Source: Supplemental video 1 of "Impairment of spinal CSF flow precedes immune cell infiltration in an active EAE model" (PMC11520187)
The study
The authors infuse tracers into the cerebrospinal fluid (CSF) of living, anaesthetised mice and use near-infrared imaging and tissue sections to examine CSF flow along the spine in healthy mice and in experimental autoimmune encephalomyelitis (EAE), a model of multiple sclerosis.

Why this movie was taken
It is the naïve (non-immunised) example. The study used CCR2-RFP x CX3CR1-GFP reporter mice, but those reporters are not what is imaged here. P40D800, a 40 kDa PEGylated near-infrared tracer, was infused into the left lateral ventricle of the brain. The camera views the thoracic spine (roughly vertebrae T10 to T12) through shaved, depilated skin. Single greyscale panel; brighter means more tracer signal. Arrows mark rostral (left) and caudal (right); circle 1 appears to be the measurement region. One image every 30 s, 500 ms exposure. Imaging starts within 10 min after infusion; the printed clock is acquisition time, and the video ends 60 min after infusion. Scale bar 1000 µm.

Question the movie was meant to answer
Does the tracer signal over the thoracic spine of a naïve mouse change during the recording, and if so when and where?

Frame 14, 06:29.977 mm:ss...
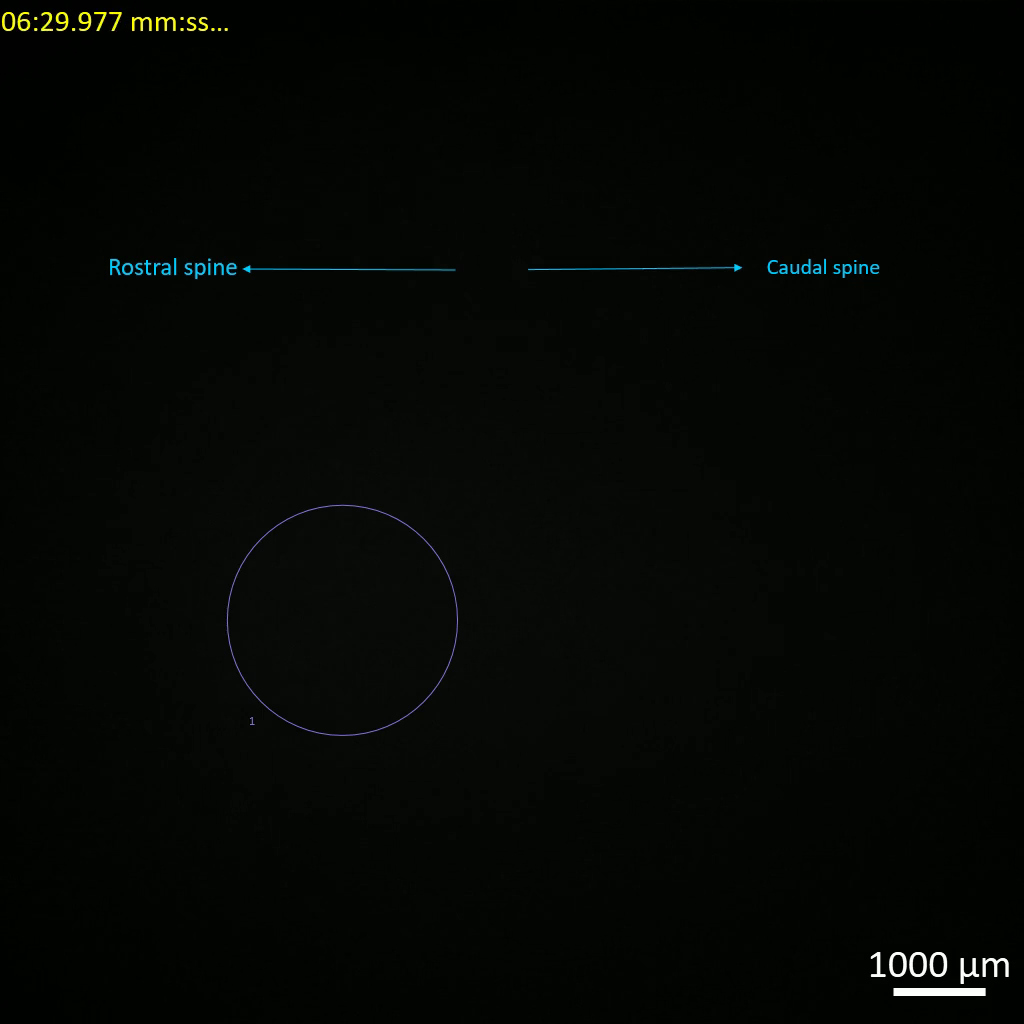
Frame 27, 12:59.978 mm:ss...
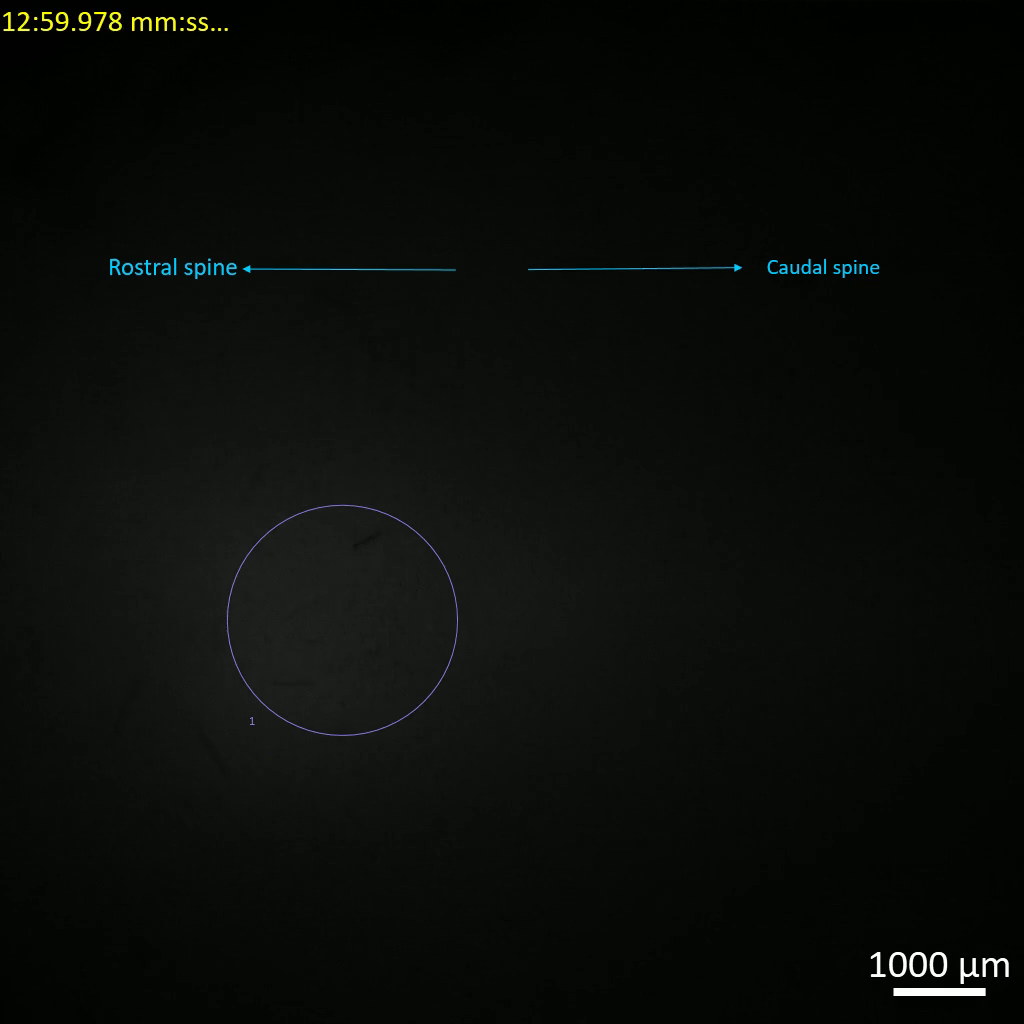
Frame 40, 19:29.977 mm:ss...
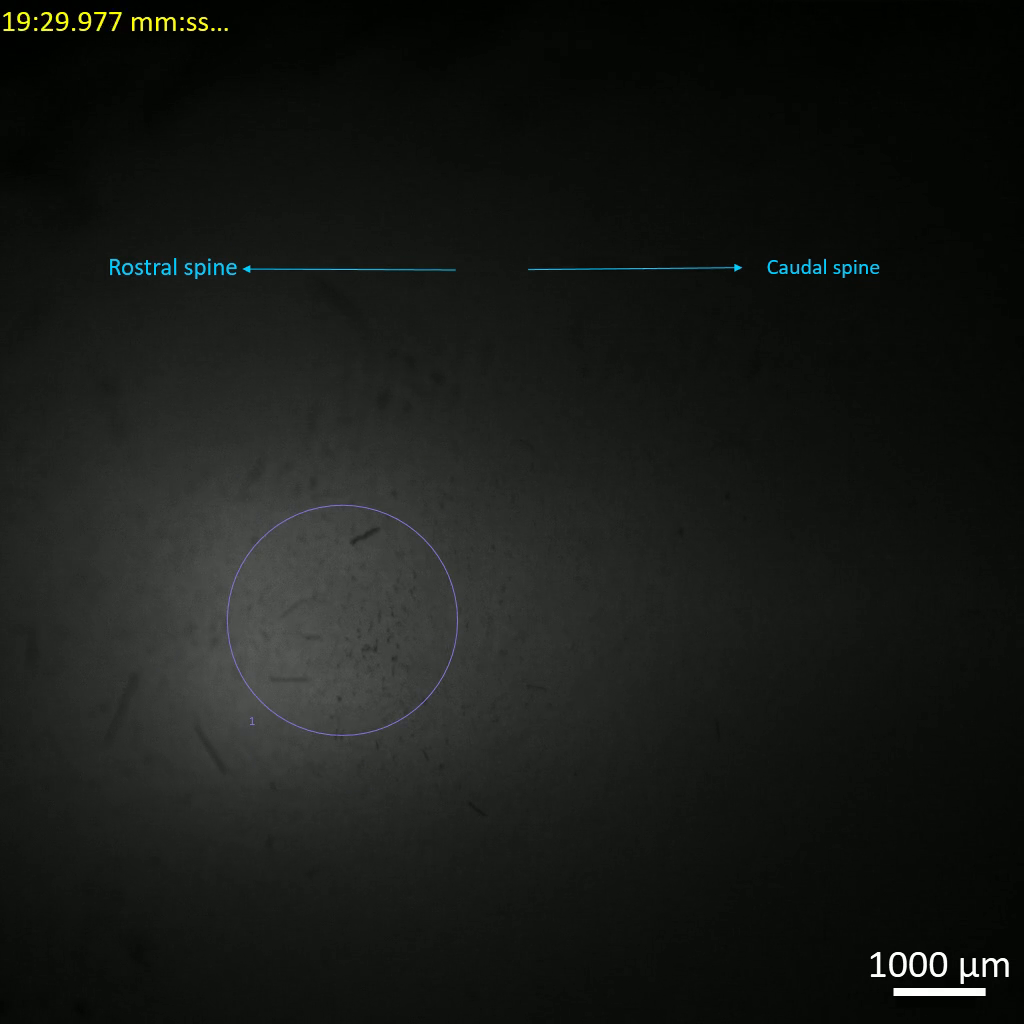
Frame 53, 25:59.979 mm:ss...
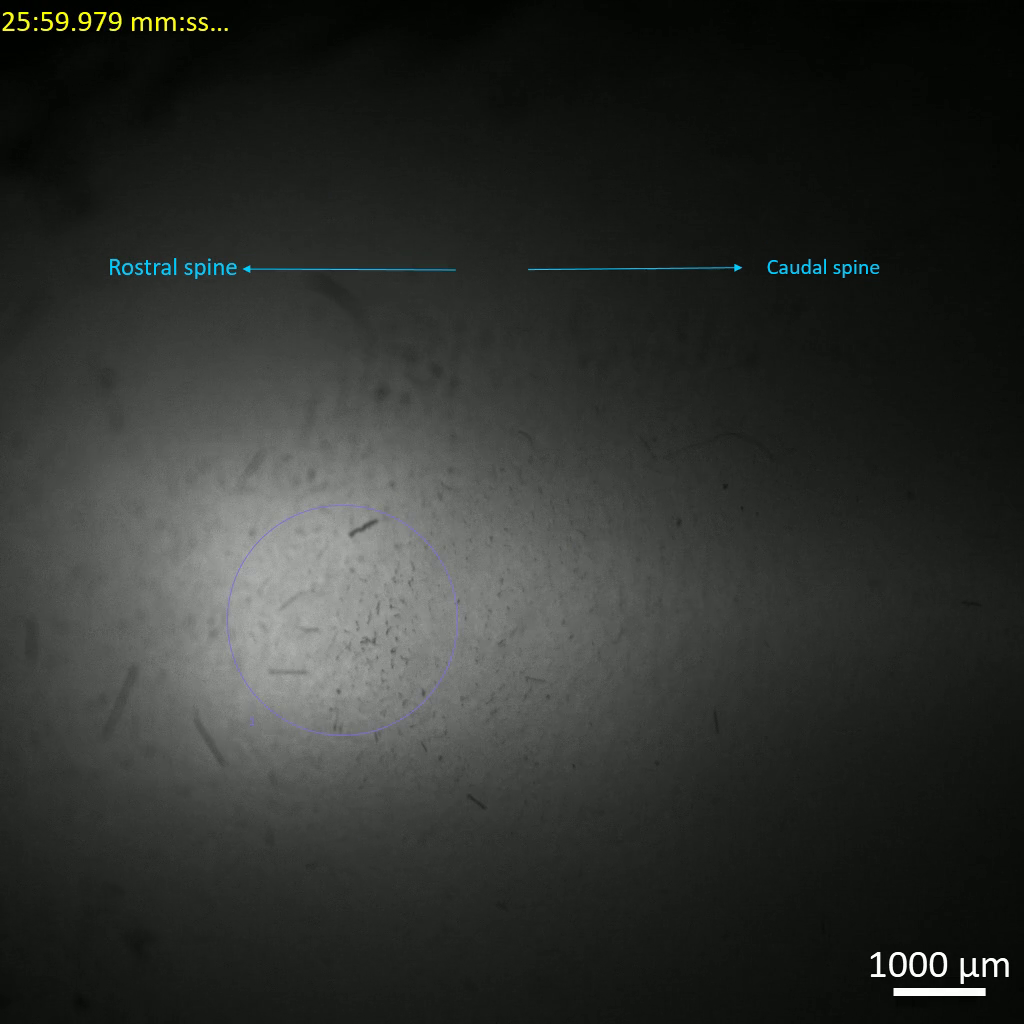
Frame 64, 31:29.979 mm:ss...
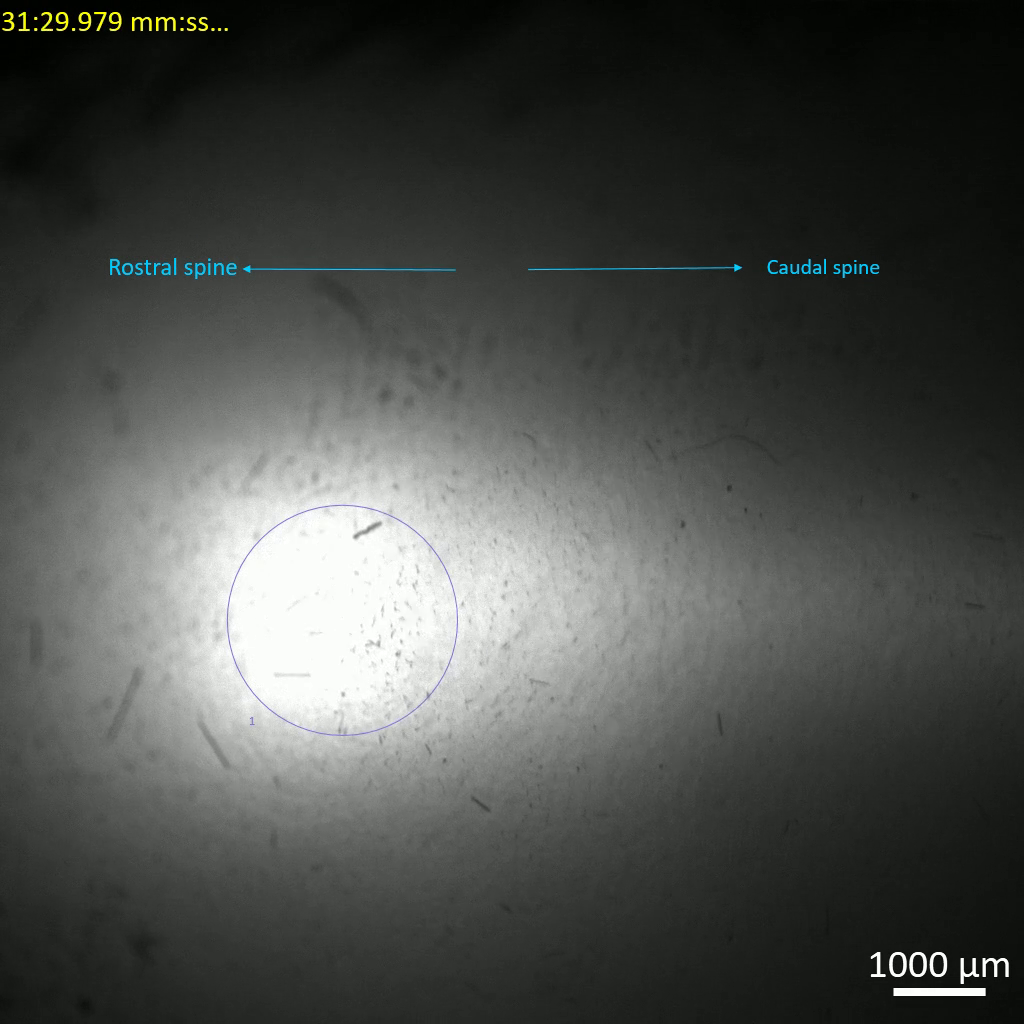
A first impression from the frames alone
The axial gradient of gain reverses: rostral tissue leads early, then the caudal band catches up and overtakes it. Frames, using display intensities from my notes: between 6.5 and 13 min the rostral edge gains about fourfold and the caudal edge about twofold. After about 26 min this inverts, and the caudal edge passes the rostral edge at about 36 min. The brightest point also moves about 0.4 mm caudally inside circle 1 before saturation. Fixed light or a fixed thin spot cannot change the relative timing. Inference: dispersive mixing plus slow net caudal transport. Tracer pooling caudally could also contribute.

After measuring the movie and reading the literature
Spinal dye signal shifts tailward after 23 minutes
In one healthy mouse, dye infused into the brain's fluid first lit the headward and middle part of a 10 mm stretch of spine, and from about 23 minutes of recording the tailward part brightened faster and passed the headward edge at about 37 minutes, as expected if dye spreads tailward.

Tests that cannot be run come first: there is one naive movie, eight-bit and display-scaled, so nothing here has been repeated in a second naive mouse, and neither raw counts nor a turned animal is available. The finding stands in 1 of 1 naive movie.

In that mouse, tracer infused into the brain ventricle lights the lower thoracic spine unevenly, and the pattern moves tailward. With background removed, the caudal edge is about 0.3 as bright as the rostral edge at 18-22 min, 0.92 at 36 min and 1.28 at 48 min, crossing at 37.5 min. Neither edge is clipped in its mean; drift is at most about 7 pixels, and a 10-pixel shift alters the ratio by at most 0.04. So the late overtaking is real in the pixels, though the crossing time also reflects local tissue transparency.

The early half is weaker. The rostral 'lead' rests on a few grey levels over an offset; from 10 to 22 min the corrected ratio is nearly flat. The change begins at 22-24 min, almost together at all 14 positions fitted, after an unexplained field-wide pause. That is not a resolved travelling front.

As the caudal edge brightens, its band narrows and its contrast rises from 0.42 to 0.66. I first read this as a deep supply followed by a shallow one. A test went against that. A single line of tracer viewed through scattering tissue, thinner caudally but unchanging in time, reproduces the contrast at both ends, while the fitted caudal share of the source grows about two- to sixfold depending on the mask. An apparent depth change in an earlier fit was largely a consequence of which pixels were clipped. The simplest account is therefore ordinary caudal spread: early caudal glow is largely scattered light from tracer further rostral, and local tracer takes over later. The model does not explain the pause or the near-simultaneous break.

What drives the spread is untested. A rostral-edge-driven advection-dispersion fit needs an added prompt term and returns a delay that does not lengthen with distance, so the first reader's mechanism is possible but yields no velocity.

The EAE-peak movie shows no reversal, but scarcely any tracer either, so it is a weak control. The authors report a delay, a steady rise and cranial-to-caudal flow and plot one region's mean over time; the other figures opened give tissue sections by segment or endpoint images. Caudal flow is established, and a preprint measures segmental front speeds by MRI. What is left as new is a one-mouse time course within a 10 mm field, and a caution: diffuse skin imaging hides local arrival until scattered light is exceeded.

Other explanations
1. Two compartments, early deep (canal/ventral) then late superficial. For: the caudal band narrows, added signal falls from 5.8 to 2.7 mm half-width, a uniform fixed kernel fails late (contrast 0.60 v 0.45), and the authors describe fast canal and slower subarachnoid flow. Against: not needed once caudal tissue may be thinner; the preferred uniform depth change largely disappears with one pixel mask (60-150 px with no trend), so in a check it was confounded by clipping; naive thoracic canal tracer in sections is far weaker than subarachnoid (a check v; 60 min, different tracer). 0.15.
2. A plug or advection-dispersion front with measurable speed (first reader's mechanism). For: half-of-final time 28.3 min rostral, 35.3 min caudal. Against: fit without a prompt term is poor (costs 117-148, columns 10-15); with it 8-51, delay 17-18 min not lengthening over columns 8-15. The prompt term can be scatter, so advection-dispersion is not excluded; its velocity is not identifiable. A sub-case of the favoured account, not exclusive.
3. Posture, focus, illumination: pause and peak wandering fit; the 25 min smooth rise with small drift does not. 0.08.
4. Gamma, offset, clipping: explain much of the early lead, not the crossing of unclipped edges. 0.05.
5. Pooling by slope or dead end: compatible, untested. 0.1.

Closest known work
Nearest opened: PMC11520187 (source; same movie, caudal flow and delay reported). Left as new: only the within-field time course in one mouse.
PMC13621999 (opened in passages, preprint): MRI arrival times and segmental front speeds in mouse spinal SAS after cisternal or lumbar injection; same question of axial kinetics, different route, tracer and method.
PMC9960470 (opened): quantum dots along much of the vertebral column within 5 min in awake mice; snapshots. It says Ma et al. 2019 J Exp Med saw thoracic tracer by 30 min awake, later under anaesthesia.
Ma et al. 2019 J Exp Med: NOT opened (not found in searches); the likeliest place for similar NIR movies.
PMC8004496 (opened, review): caudal flow by canal and SAS.
PMC8855808 (opened): MRI, cervical spine after ventricular infusion. PMC6794292 (opened): thoracic and sacral NIR at 60 min. PMC7706057 (opened): NIR kinetics of one spinal ROI. PMC6338719 (opened): passages found do not treat spinal kinetics.

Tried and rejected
My own first reading, two compartments at different depths, was tested and demoted: a uniform kernel seemed to require a depth change, but with the same mask in every frame that trend mostly vanished, and a depth varying in space only fitted throughout. My earlier argument that early caudal light is too bright and ridge-like for scatter holds only for a single hot spot, not for scatter from a line source. Advection-dispersion without prompt term: poor, parameter on its bound; columns 2-6 degenerate. First drift registration partly locked to labels, repeated on other patches. Middle columns after about 31 min clipped. Successive frames differ throughout. No prior two-phase NIR account found; J Exp Med 2019 not found (a guessed id in a check was another paper). Not runnable here: raw counts, more naive mice, turned animal, rotated light.

